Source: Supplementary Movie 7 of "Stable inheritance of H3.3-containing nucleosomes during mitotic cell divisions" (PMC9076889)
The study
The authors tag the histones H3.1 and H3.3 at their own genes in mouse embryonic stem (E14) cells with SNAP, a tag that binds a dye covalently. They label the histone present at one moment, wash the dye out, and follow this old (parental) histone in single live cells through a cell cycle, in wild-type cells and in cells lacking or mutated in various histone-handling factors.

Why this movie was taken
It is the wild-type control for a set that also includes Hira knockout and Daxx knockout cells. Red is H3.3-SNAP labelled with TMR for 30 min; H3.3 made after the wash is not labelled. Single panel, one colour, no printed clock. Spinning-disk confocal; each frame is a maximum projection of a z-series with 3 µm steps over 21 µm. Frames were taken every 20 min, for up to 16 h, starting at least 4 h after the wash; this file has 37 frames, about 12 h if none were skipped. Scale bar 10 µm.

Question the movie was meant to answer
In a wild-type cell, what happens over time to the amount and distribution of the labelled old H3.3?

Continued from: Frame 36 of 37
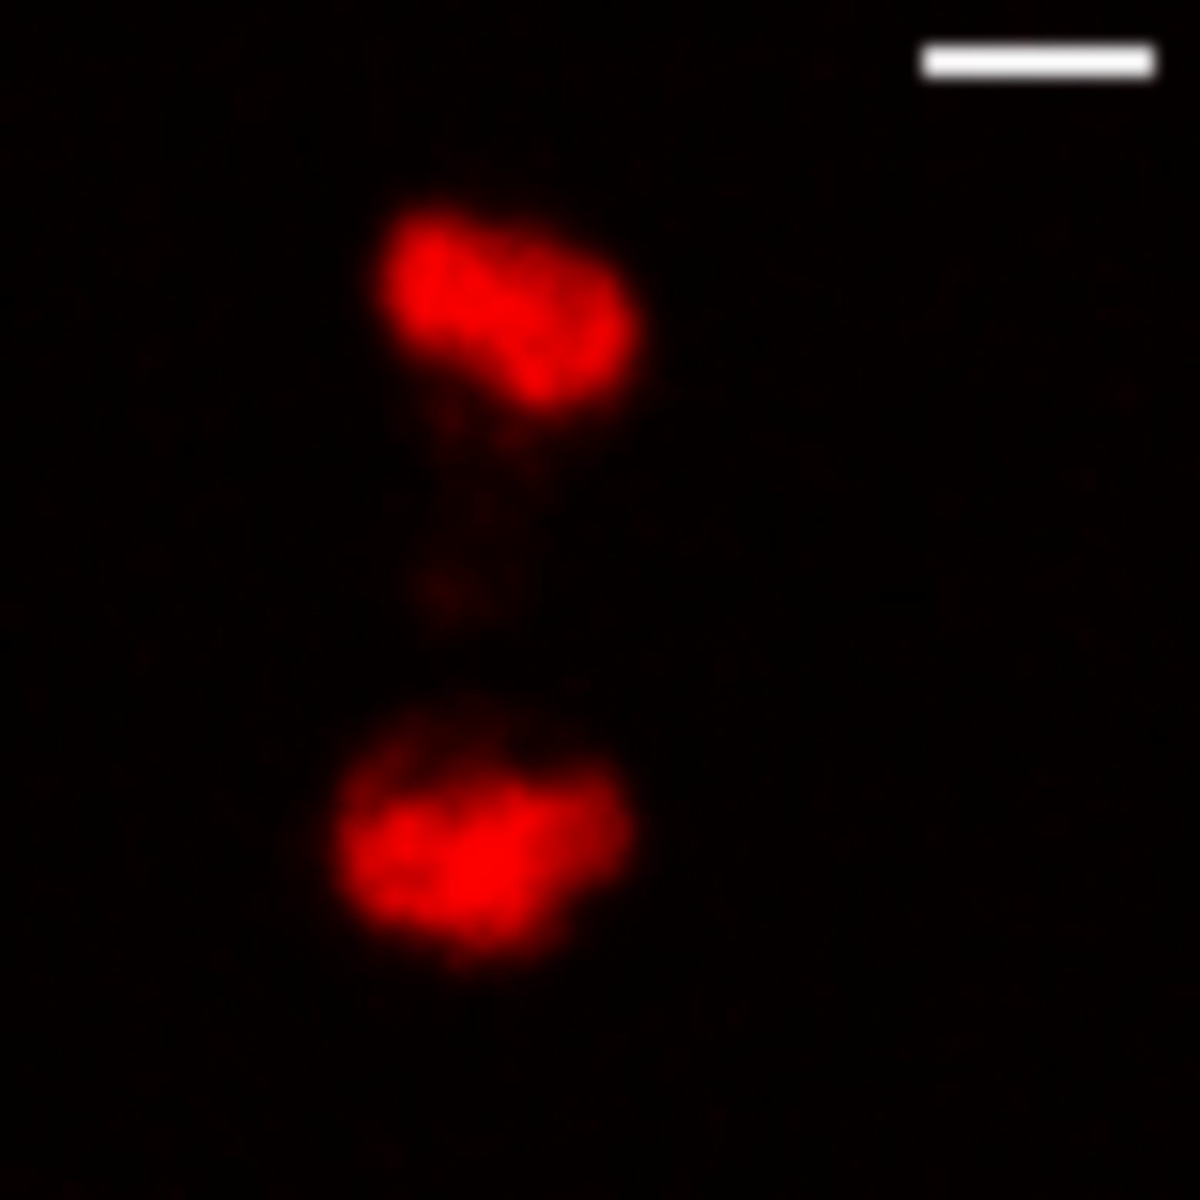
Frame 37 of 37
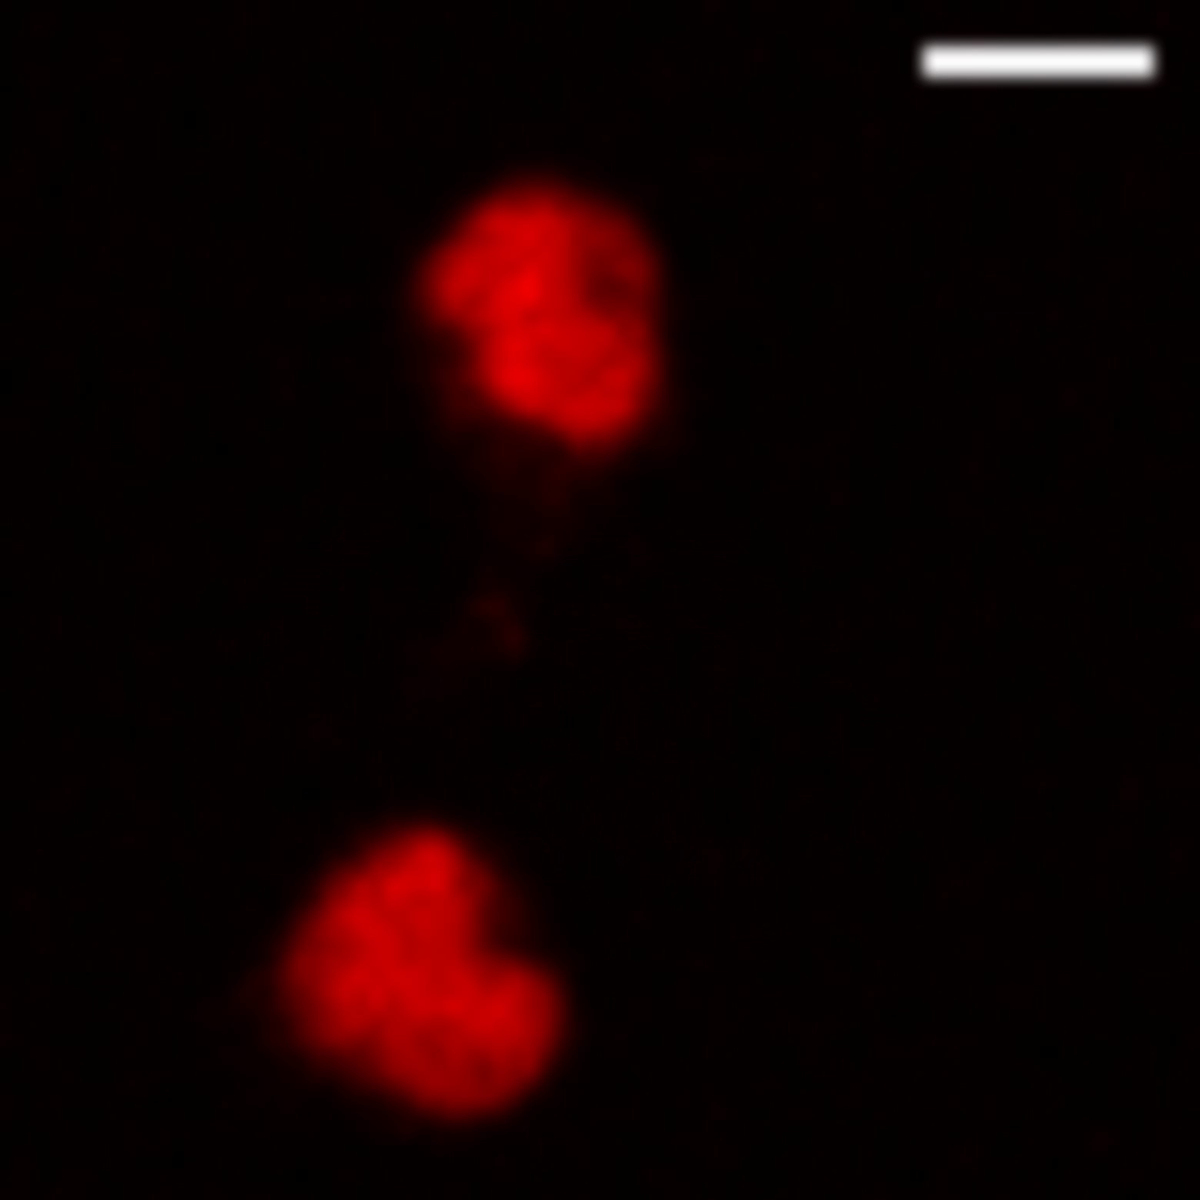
The two daughters are leaving mitosis: their chromosome sets are loosening into new nuclei, probably in late telophase or very early G1. Within 20 minutes each mass has become rounder and smoother, roughly 10 by 12 µm, and near-saturated brightness has given way to a finely mottled label. Projected area rises by about a fifth in both daughters while the total signal does not fall, so decondensation, not sudden loss of H3.3, explains the dimming. The inward-facing fringe is gone, as expected if trailing arms were drawn in, though refocusing could also remove it. One nucleus has a dark area, perhaps a re-forming nucleolus or a fold, and a shallow notch; the other is deeply notched, so reshaping is incomplete in both.

The daughters are now about 29 µm apart, mostly because one moved nearly 6 µm, probably through cell elongation or spreading. A faint patch midway could be cytoplasm near the midbody, but completed cytokinesis cannot be shown.

Old H3.3 remains nuclear and similarly bright in both daughters, which hold about 47% and 53% of the signal. Together they carry about as much projected label as the mother nucleus did 12 h earlier. This wild-type cell therefore keeps essentially all the parental H3.3 that can be tracked here and passes it on roughly equally; a small loss could still hide in the projection or in any correction for bleaching.

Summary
Old H3.3, covalently marked with TMR, stays with chromatin in a nearly constant amount as this wild-type embryonic stem cell passes from interphase through mitosis. H3.3 made after the wash is unlabelled, so brightening means compaction, overlap or better focus, not new histone. For about 10 h 20 min the cell is in interphase, with label spread through the nucleus and weak in probable nucleoli. The nucleus widens by roughly 40% in projected area over the first 7 h and dims in proportion, so the label is diluted rather than lost. The soft nucleus is also repeatedly turned, stretched and dented, including a tapered lobe at about 7 h that retracts by 7 h 40 min. At 10 h 40 min the label coarsens, in retrospect probably early prophase. Chromosomes are condensed at about 11 h and gathered into an array by 11 h 20 min. By 11 h 40 min two separate sets have formed, and by 12 h they are decondensing into daughter nuclei, both clearly labelled. Replication was not seen. In the study's companion wild-type movie with a geminin reporter, geminin appears roughly 12 h before division if that movie uses the same frame interval, so this movie probably covers most of S phase and G2. From other work, forks pass parental histones to both sister chromatids.

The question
The amount holds. Through interphase (frames 1–33), mean brightness falls whenever projected area grows and rises when it shrinks, while their product stays within about 10% and shows no downward trend; it even drifts up slightly, which a fixed label cannot do, so that is a measure of the error. The dimming up to about frame 23 is therefore spreading. The two daughters (frame 37) share the label about 47:53 and together match the mother at the start. The distribution is equally stable: old H3.3 is nuclear and broadly spread with no lasting regional depletion, stays on condensed chromosomes (34–35), and reaches both daughters (36–37). There are limits: a maximum projection is not a true total, mitotic signal is clipped, and any bleach correction or rescaling of the published movie would flatten a slow loss. The companion Hira-knockout cell is about as flat through interphase, and the Daxx-knockout cell falls by only about 8%, so these three single cells give no sign that either chaperone is needed to keep the bulk of old H3.3. They cannot exclude local roles, or show where H3.3 was recycled.

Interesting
First, the nucleus deforms and recovers within 20–40 minutes while probable nucleoli often move together (frames 5–8, 22–25). Cytoskeletal pulling or neighbour pressure on a soft nucleus could explain this. The deformation is certain, its cause a guess. Imaging actin, microtubules and the lamina, then inhibiting myosin or microtubules, would test it.

Second, old H3.3 shows no prominent round foci in interphase, although mouse chromocentres are usually conspicuous with DNA dyes. This fits fixed-cell work in mouse embryonic stem cells, where H3.3 is even or weakly depleted at chromocentres in nearly all cells, while H3.1 is often enriched there [PMC12134209]. DAXX–ATRX supply to pericentric repeats thus need not give visible enrichment. Without a DNA marker, and with 3 µm steps, mild depletion would be missed here. Co-imaging DNA or HP1 in finer z-sections, normalised to DNA, would test it.

Third, the daughters re-form differently shaped nuclei: one is deeply notched, the other has a shallower notch and a dark area (frame 37). A notched daughter beside a smoother one also appears in another wild-type cell of this study (Supplementary Movie 10), so this is not peculiar to one division. It could reflect viewing angle, envelope reassembly around a residual gap near the spindle pole, or unequal timing. Imaging envelope and nucleolar markers every 2–3 minutes in many divisions would distinguish these.

